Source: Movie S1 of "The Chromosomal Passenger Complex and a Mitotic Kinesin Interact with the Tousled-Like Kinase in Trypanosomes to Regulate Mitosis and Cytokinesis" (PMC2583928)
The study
The authors examine a set of proteins associated with the Aurora-like kinase TbAUK1 in the parasite Trypanosoma brucei, using protein tagging, interaction tests and RNAi knockdown in the insect (procyclic) and bloodstream forms. TbCPC1 is one of these proteins; earlier work on it used fixed, immunostained cells.

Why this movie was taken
To follow TbCPC1 in a living cell. Procyclic cells, with no knockdown, express TbCPC1 fused to EYFP from one of its own gene copies. Cells lie on a 1% agarose pad to limit swimming, which the authors note may not be optimal for division. Three panels, apparently: left, TbCPC1-EYFP (green); middle, Hoechst DNA dye (red), which stains the nucleus and the kinetoplast (mitochondrial DNA); right, both merged with the transmitted-light image (called phase in the caption; DIC was used for autofocus). Images were taken every 10 min; the file has 45 frames. No clock or scale bar is visible in the frames seen.

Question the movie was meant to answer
Where is TbCPC1-EYFP in a living cell during mitosis and cytokinesis, and does its location change over time?

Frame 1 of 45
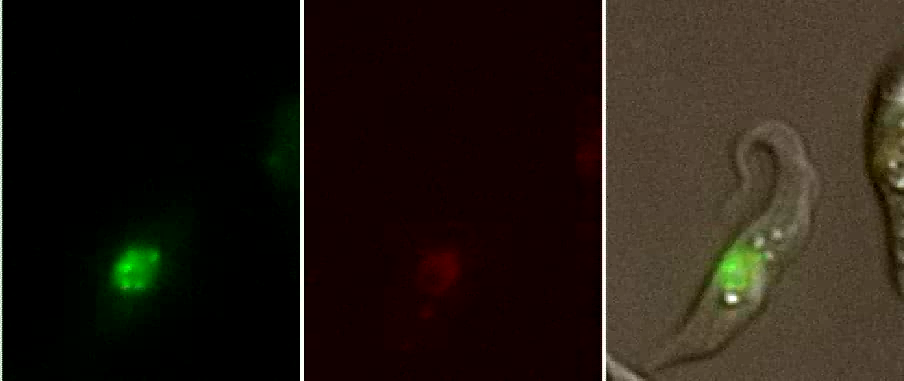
This procyclic *Trypanosoma brucei* cell is still before nuclear division, with most of its TbCPC1-EYFP held in a single nucleus. The trypanosome carries two DNA-containing organelles that must both be copied and shared out: the nucleus and the kinetoplast, which is tied to the flagellar base. From other work, the kinetoplast divides first, and the nucleus then divides by closed mitosis, with the spindle forming inside an intact envelope. Cytokinesis cleaves lengthwise from the anterior end, between the old and new flagella. TbCPC1 partners the kinase TbAUK1 in a chromosomal passenger complex, which in fixed cells moves from chromosomes to the central spindle and then to the cleavage region. The experiment asks whether one living cell shows that relocation.

Here TbCPC1 fills the Hoechst-stained nucleus and concentrates in several foci, perhaps on chromosomes, which would suit S phase or G2, although foci alone cannot fix the stage. Hoechst also marks a small spot toward one tapered end, probably a kinetoplast, making that end posterior and the curled end anterior. A fainter second spot beyond it could be a sister kinetoplast, which would favour G2 or early mitosis, but the staining is too weak to decide. No cleavage furrow is visible.

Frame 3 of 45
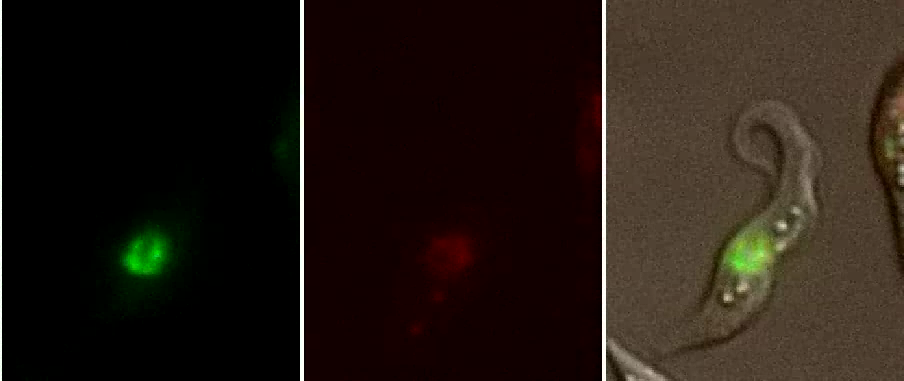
The trypanosome has two separate kinetoplasts but still one nucleus, so it is probably in G2 or just entering mitosis. Hoechst now marks two distinct spots posterior to the nucleus, which settles the earlier doubt in favour of sister kinetoplasts. Their spacing hardly changes over these 20 minutes, so they had probably segregated before filming began, with the fainter one simply harder to see at first.

TbCPC1 stays inside the nucleus, but its foci give way to a patchy ring around a darker centre. Hoechst is also weaker there, so the gap is probably the DNA-poor nucleolus, with TbCPC1 on or among the surrounding chromatin. A change of focal plane or nuclear rotation could also turn foci into a ring, so this is not yet firm evidence of relocation. The nucleus has not lengthened into a spindle-like shape, and no furrow is visible. The anterior flagellar end uncurls and recurls, showing that the cell is still motile.

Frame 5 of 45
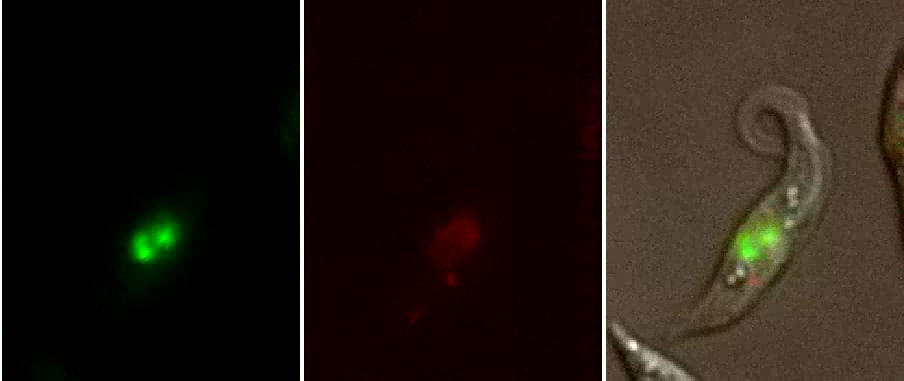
The trypanosome is probably entering mitosis: TbCPC1 gathers into fewer, denser patches inside a nucleus that is still single. The patchy ring first opens on one side, with TbCPC1 brightest on the posterior side, then resolves into two lobes lying roughly along the cell's long axis. Because the pattern changes stepwise over 20 minutes, real redistribution seems likelier than before, although a rotating ring seen edge-on could also look like two lobes.

The lobes should not be read as two daughter chromosome sets. Hoechst still marks one continuous, slightly more oval mass around them, so anaphase is not shown, and neither is a compact central-spindle band. TbCPC1 may be collecting on particular chromosome regions or an early spindle, but no spindle marker tests this.

The kinetoplasts now move apart by roughly a third. In other work, microtubules drive this by separating the flagellar basal bodies, though the cell's changing posture could contribute. No furrow is visible.

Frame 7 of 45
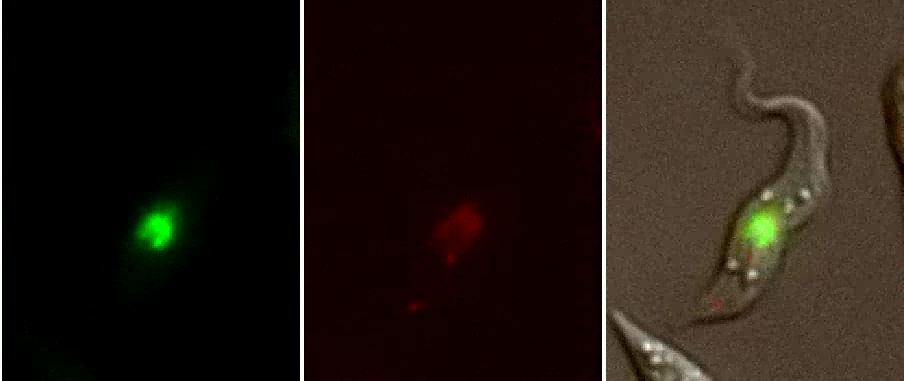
The trypanosome probably progresses toward metaphase, as TbCPC1 converges from separate patches into one compact, bright mass near the middle of the nucleus. The two lobes first become about three unequal patches, and most of the change to a single mass comes in the last 10 minutes. This further supports reading the lobes as a passing arrangement rather than daughter chromosome sets.

Hoechst still marks one oval nucleus extending beyond the TbCPC1 mass, so TbCPC1 now occupies only part of the DNA-containing region. It may be gathering with kinetochores as chromosomes align on the spindle, since other work finds the trypanosome passenger complex at kinetochores from S phase to metaphase (PMC10987093). Trypanosome chromosomes condense little, so Hoechst cannot confirm alignment, and refocusing or nuclear rotation could also make patches overlap.

The kinetoplasts draw apart by about another fifth, mostly in the last 10 minutes, so their segregation continues at much the same pace as before. The nucleus has not moved between them. The anterior end uncurls, which reflects motility; neither anaphase nor furrowing is visible.

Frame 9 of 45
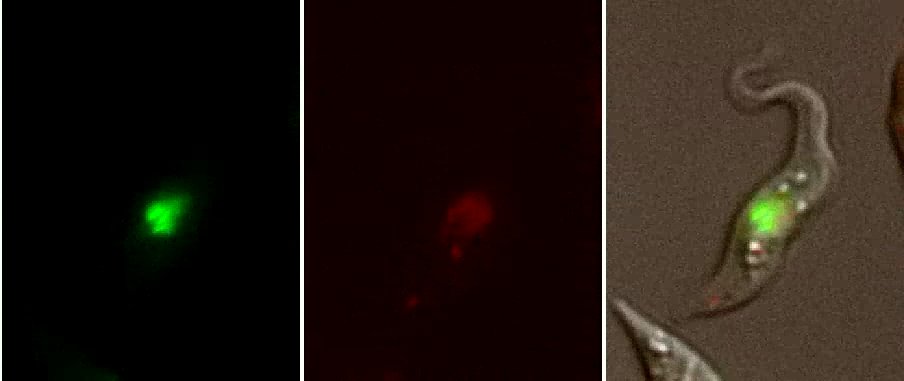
The trypanosome remains before visible anaphase, and TbCPC1 rearranges within its single nucleus without leaving it. The TbCPC1 mass stays compact for another 10 minutes while a fainter extension reaches toward the anterior, then broadens into a notched, streaky patch. The compact mass was therefore not clearly a lasting metaphase arrangement, and my earlier staging should be held loosely.

The streaks run roughly along the nucleus's long axis, so TbCPC1 may be spreading with chromosome regions along a forming or mature intranuclear spindle. A small change of focus or nuclear tilt could also resolve one mass into streaks, and no spindle marker decides between them. Hoechst still marks one oval nucleus with no sign of two DNA masses separating.

The kinetoplasts move apart by about another tenth across both intervals, consistent with continuing basal-body separation, and both still lie posterior to the nucleus. The anterior end keeps bending, and no furrow is visible.

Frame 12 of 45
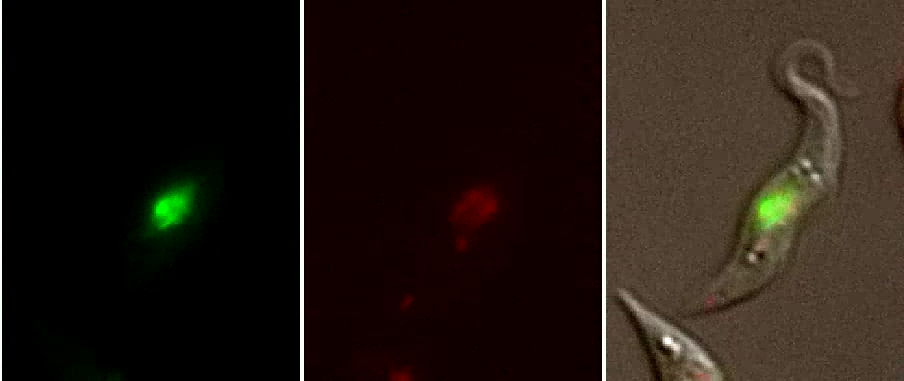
The trypanosome still shows no anaphase after another 30 minutes, but TbCPC1 settles into an elongated, tapering patch along the long axis of its single nucleus. The notched patch first tightens, with a thin extension toward the anterior, then lengthens along that axis and keeps this form for the last two time points. That persistence favours a real arrangement along the axis over a passing tilt or focus effect, perhaps TbCPC1 on chromosomes associated with an intranuclear spindle, though no spindle marker tests this. Hoechst remains one oval mass, with a dimmer interior that could be the nucleolus, so the elongated TbCPC1 patch is not evidence that DNA is separating.

The kinetoplasts draw apart by nearly a fifth, in steady steps. The anterior one keeps its distance from the nucleus while the other stays near the posterior tip, so the cell body between them lengthens, probably with basal-body separation, although straightening could contribute. No furrow is visible.

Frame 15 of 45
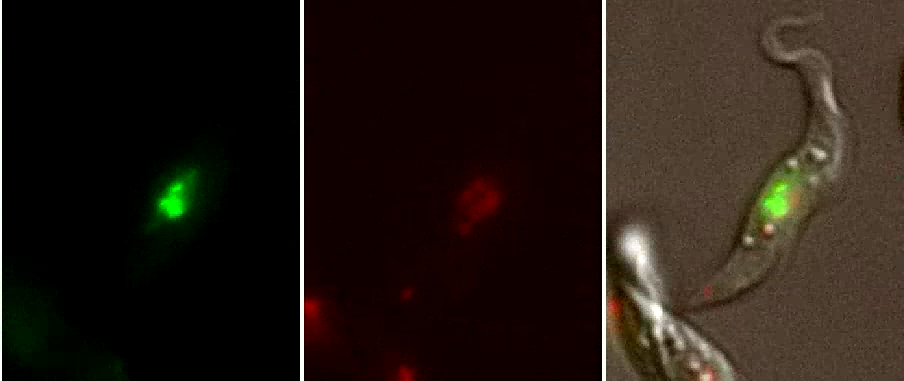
The trypanosome is still before visible anaphase, but TbCPC1 draws into a narrower arrangement along the long axis of its nucleus, as it might on chromosomes associated with an intranuclear spindle. The tapering patch persists for 10 minutes, then tightens, and by the end a bright central mass carries a smaller focus on its anterior side, with thin, faint extensions toward both poles. The extensions could follow spindle fibres, but refocusing could sharpen them too. Hoechst still marks one oval, uneven DNA mass wider than the TbCPC1 signal, so the two foci are not separated daughter sets.

The kinetoplasts separate by nearly another tenth. The anterior one, which had kept its distance from the nucleus, now moves up against its posterior side, mostly between the second and third time points. Continued basal-body separation probably carries it there, although nuclear movement or tilt could contribute. The nucleus has not passed between the kinetoplasts, and no furrow is visible.

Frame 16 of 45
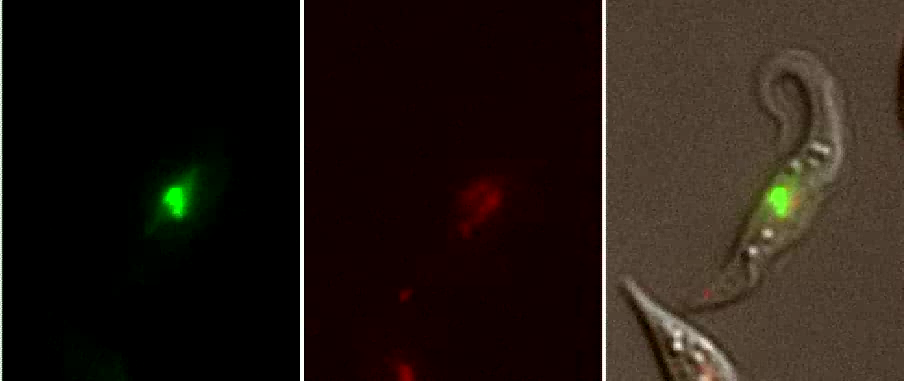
The trypanosome now looks closest to metaphase: TbCPC1 pulls together into one dense central mass, with a faint signal tapering from it toward both nuclear poles. Over these 10 minutes the anterior focus merges with the main mass, while the extensions persist, making refocusing alone a weaker explanation for them. This layout would fit passenger complexes gathered with chromosomes at the middle of an intranuclear spindle, with a little TbCPC1 along its fibres. An earlier compact mass spread out again, however, so one time point does not fix the stage.

Hoechst marks a single nucleus, now streakier along the long axis. Its DNA may be drawn out along the spindle, but it has not split, so anaphase is not shown. The kinetoplasts barely move, the anterior one remaining against the nucleus.

A curved ridge appears across the posterior body between the nucleus and posterior kinetoplast. It might reflect body remodelling or simple bending, and it is not yet evidence of a cleavage furrow; TbCPC1 is not seen there.

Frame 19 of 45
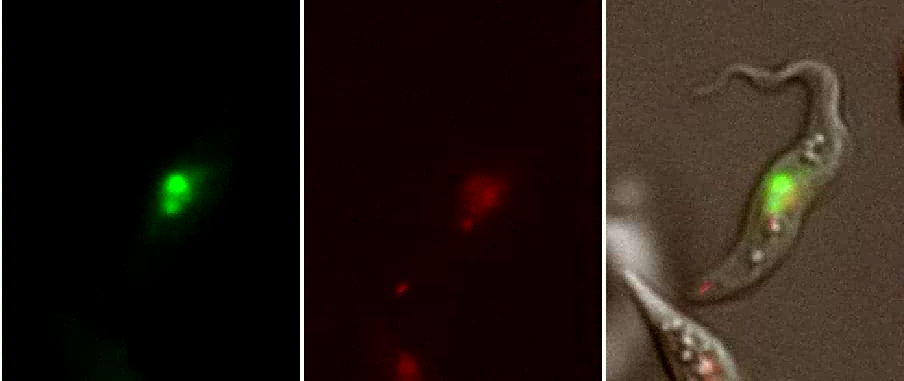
The trypanosome has still not entered visible anaphase: TbCPC1 leaves its compact arrangement and keeps rearranging inside one nucleus. The dense mass first gives way to a larger patch with a separate anterior focus, then a broad, lumpy patch, and finally two touching lobes along the long axis, the anterior one brighter. The metaphase-like layout of the last note therefore did not last, and that staging was too confident.

Hoechst still marks one DNA mass, so the lobes are not daughter sets. TbCPC1 may be following chromosomes that shift before stable alignment, although nuclear rotation or refocusing could contribute. Three hours into filming, the cell may be in a long G2 or early mitosis, or slowed by the agarose or imaging.

The kinetoplasts show no clear further separation, and the anterior one stays beside the nucleus. The posterior ridge vanishes within 10 minutes, which favours bending or a fold over a cleavage furrow.

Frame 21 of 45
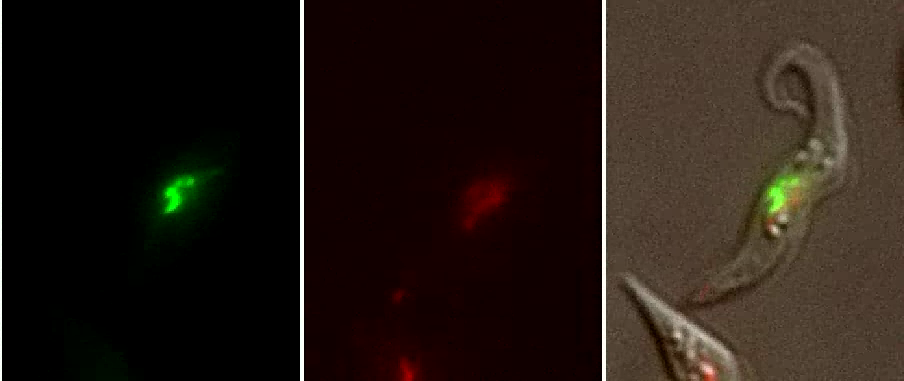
The trypanosome remains before visible anaphase, as TbCPC1 draws out inside its single nucleus from a compact mass into a crooked band with a thin anterior extension. The two lobes first merge, with a faint line already reaching toward the anterior. In the last 10 minutes the mass opens into a thick posterior part joined to a smaller anterior focus, and the line beyond it sharpens.

That line recurs in the same direction as earlier extensions, which makes TbCPC1 on an intranuclear spindle fibre more plausible, with the thicker signal perhaps on chromosomes still being arranged. The whole pattern is crisper with less haze, so better focus probably explains part of the change.

Hoechst marks one uneven mass, with TbCPC1 toward one side of it, so the band is not two separating DNA sets. The kinetoplasts draw apart by about a tenth: the anterior one stays against the nucleus while the posterior one moves toward the tip. Basal-body separation therefore probably continues even though the nucleus has not divided. No furrow is visible.

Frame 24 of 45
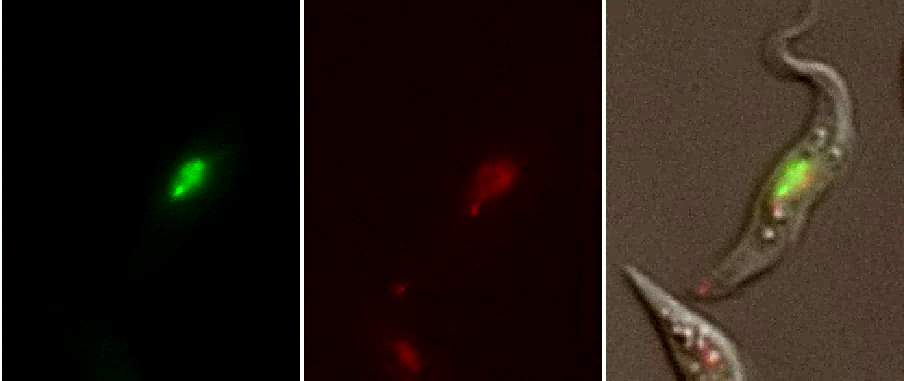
The trypanosome still has not entered visible anaphase: over these 30 minutes TbCPC1 spreads from its crooked band into a broader oval filling more of the single nucleus. The band first thickens while keeping its anterior focus and thin extension, then becomes lumpy, and finally evens out apart from one bright focus at its posterior end. TbCPC1 may be redistributing over chromosomes that have not aligned stably, but the signal also grows hazier, so defocus probably contributes. The extension fades with that haze, so its loss does not show that a spindle fibre disassembled.

Hoechst still marks one DNA mass around a dimmer interior, perhaps the nucleolus. The anterior kinetoplast remains against the posterior side of the nucleus, yet the kinetoplasts keep drawing apart slowly, by a little under a tenth, so segregation continues while anaphase waits. In growing cultures the procyclic cycle averages about 8.5 hours (PMC1914216), with this stage only a fraction of it, so nearly four hours here suggests a delay, possibly from agarose, dye or light. The anterior end uncurls, so the cell remains motile; no furrow is visible.

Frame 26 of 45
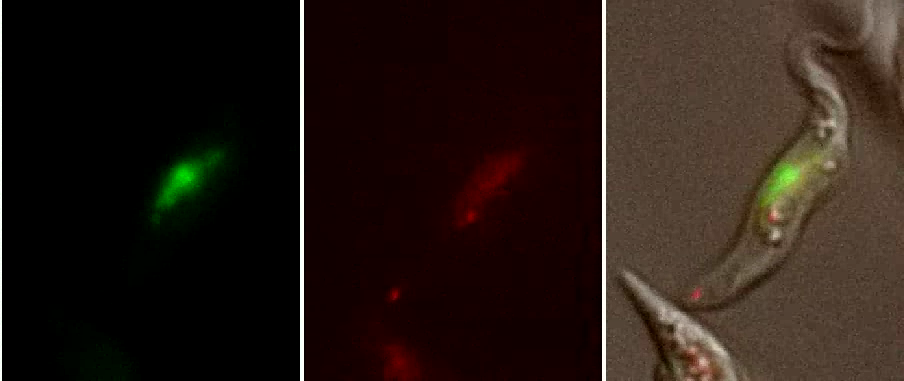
The trypanosome now shows its strongest sign of spindle elongation, as the nucleus lengthens along the cell's long axis and TbCPC1 stretches with it. TbCPC1 first narrows and lengthens into a tapering streak, then stretches further, so that after 20 minutes it is about half again as long, with a bright central mass and fainter arms reaching toward both nuclear poles. Earlier TbCPC1 stretching occurred within an oval DNA mass, but this time the Hoechst-stained DNA draws out in both steps as well, into a streaky band at least half again as long.

The kinetoplasts keep their spacing, so general stretching of the cell is unlikely to explain this. An intranuclear spindle is probably pushing the nuclear poles apart, with TbCPC1 concentrated near its middle and some along its length. Nuclear tilt could contribute, and Hoechst still shows no clear gap, so this is late metaphase or early anaphase at most.

The posterior end of the nucleus now reaches alongside the anterior kinetoplast, perhaps beginning the passage between kinetoplasts known from other procyclic cells. No furrow is visible.

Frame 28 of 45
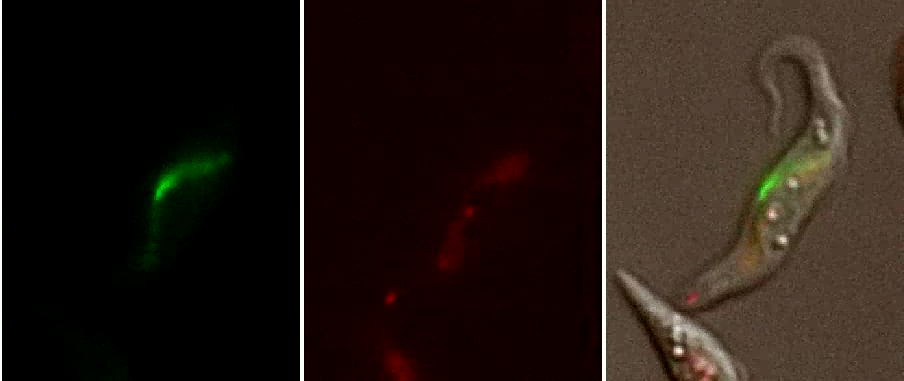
The trypanosome is now in anaphase: its DNA separates into two masses while TbCPC1 concentrates on the narrow region between them, probably the central spindle. The nucleus first bends into a slender arc, with TbCPC1 along its outer side. Ten minutes later, Hoechst shows an anterior and a posterior mass with little stain between them. This split makes refocusing or tilt an unlikely explanation, and fits the late metaphase or early anaphase reading of the last note.

The anterior end of the nucleus hardly moves, while its posterior end advances past the anterior kinetoplast, so spindle elongation probably pushes one daughter DNA set into the space between the kinetoplasts. That supports the passage suggested earlier.

TbCPC1 is brightest near the gap, but a long arm still runs along the anterior DNA and a thinner strand reaches the posterior set. Relocation therefore looks partial, although focus may exaggerate the asymmetry. The DNA may still be bridged, and no furrow is visible.

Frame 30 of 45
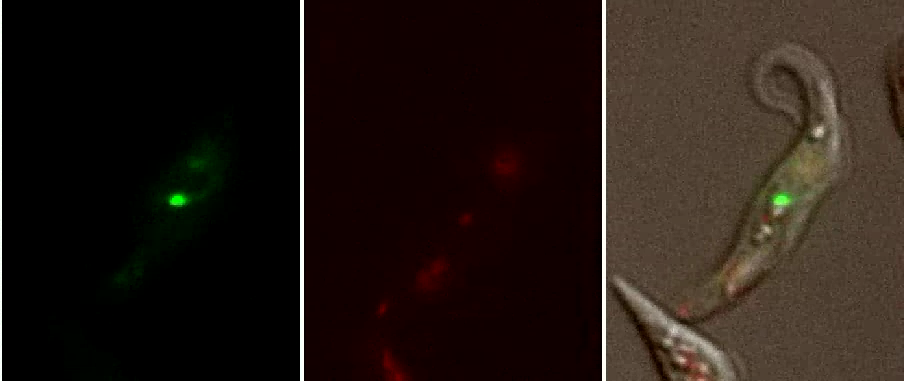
The trypanosome is completing nuclear separation, and TbCPC1 leaves both DNA sets to condense into a single focus between them. The DNA masses move apart by about another quarter, mostly in the first 10 minutes, then round up. Their order from the posterior end, kinetoplast, nucleus, kinetoplast, nucleus, confirms the passage of one nucleus between the kinetoplasts.

TbCPC1 first thins to a bright streak trailing toward the anterior nucleus, then shrinks to one compact spot, with only faint signal left at either nucleus. Chromosomal passenger complexes are probably being concentrated where central-spindle microtubules overlap, with the spindle then narrowing or disassembling.

In the last 10 minutes the spot shifts from beside the cell edge to the interior near the anterior kinetoplast. It stays closer to the anterior nucleus and joined to that side by a faint arc, so it may be drawn along a spindle remnant, although cell rotation could contribute. TbCPC1 has not reached the anterior tip, where cleavage normally begins, and no furrow is clearly visible.

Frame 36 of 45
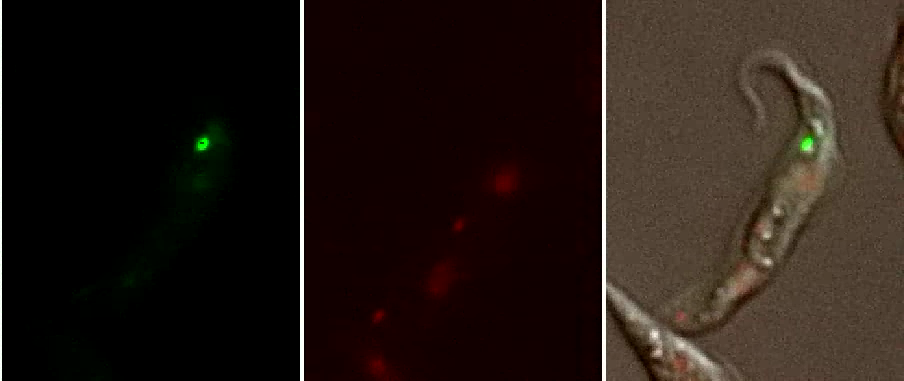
TbCPC1 leaves the space between the daughter nuclei and travels toward the anterior, where trypanosome cleavage begins, so the passenger complex is probably moving from finishing mitosis to preparing cytokinesis. The route has stages: the focus stays inside the cell for about 10 minutes, then drifts posteriorly and outward to the cell edge beside the anterior kinetoplast, rests there for about 10 minutes, turns back and passes the anterior nucleus in the last 20 minutes. A stop at the cell's mid-edge fits other live and fixed cells, where the complex pauses at the dorsal midpoint, along the flagellum attachment zone, before moving forward (PMC2734176).

The kinetoplasts keep their spacing and the nuclei draw together by only about an eighth, far less than the focus travels, so cell movement or rotation cannot explain this path. A spindle remnant pulling the focus toward the anterior nucleus, as I suggested earlier, cannot account for a path that continues beyond it. Transport along cortical microtubules is possible, but no motor or track is labelled.

Faint TbCPC1 appears near the anterior before the main focus arrives, probably an early pool at the future cleavage site; in other work a passenger-complex pool sits at the new flagellum attachment zone tip from late anaphase (PMC10987093). A lengthwise groove shows along part of the body at times, perhaps a division fold, but no furrow is clearly visible, so relocation seems to precede visible cleavage.

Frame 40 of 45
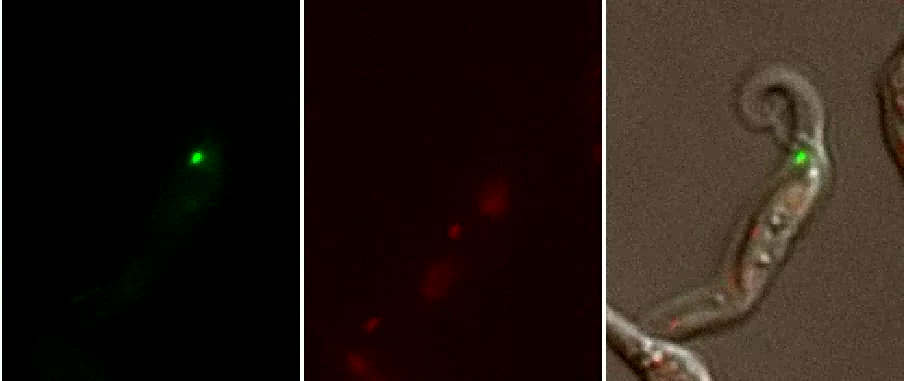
TbCPC1 reaches farther into the anterior and then turns back, as a passenger complex would if it reached the start of the cleavage path and then followed it posteriorly. The bright focus moves well ahead of the anterior nucleus over the first 20 minutes, stretching along the cell axis with a faint trail behind it. It then retreats most of that distance, mainly in the next 10 minutes. The nuclei barely change their spacing during this main retreat and the anterior end curls tightly only afterwards, so neither shortening nor curling of the cell easily explains it.

In other work, passenger proteins slide with the cleavage from the anterior toward the posterior (PMC2734176). Here a fork-like outline appears beside the focus at the last time point, perhaps early cleavage or just the curled flagellum crossing the body.

A dark lengthwise line recurs along the body beside the anterior kinetoplast and posterior nucleus. It could be the division fold that forms before a trypanosome furrow and guides it (PMC9117871), but it strengthens and fades as the cell bends, so it cannot be told from a bending crease. Both daughter nuclei and kinetoplasts keep their order, and the cell remains one body.

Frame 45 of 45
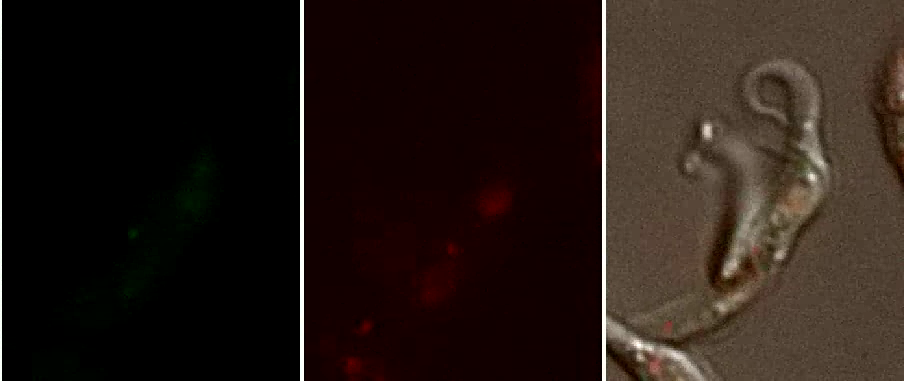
TbCPC1 continues toward the posterior along one side of the trypanosome, as a passenger complex would if it followed the cleavage path, while most of it leaves the focus. More than half of the travel comes in the first 10 minutes, when TbCPC1 passes from ahead of the anterior nucleus to beside it. It then moves on to about the level of the anterior kinetoplast. The nuclei and kinetoplasts keep their order and rough spacing, so bending alone no longer explains the retreat.

The focus loses about two thirds of its signal in that same first step, leaving a faint patch of TbCPC1 ahead of the anterior nucleus, and then fades steadily until it has nearly gone. So abrupt a loss makes dispersal or degradation likelier than bleaching alone, although defocus could contribute. In other procyclic cells TbCPC1-EYFP slides back along the cleavage path and is no longer visible by G1 (PMC2734176).

A thin projection recurs near the anterior nucleus, possibly the freed tip of the new flagellum and so the best hint of cleavage. The large forked arm at the last time point is probably a neighbouring cell: it arrives within one interval, is out of focus and brings its own diffuse Hoechst signal, while both nuclei stay in place. Furrow ingression and abscission are therefore not shown. One living cell has thus relocated TbCPC1 from nucleus to midzone, cell edge, anterior and probable cleavage path.

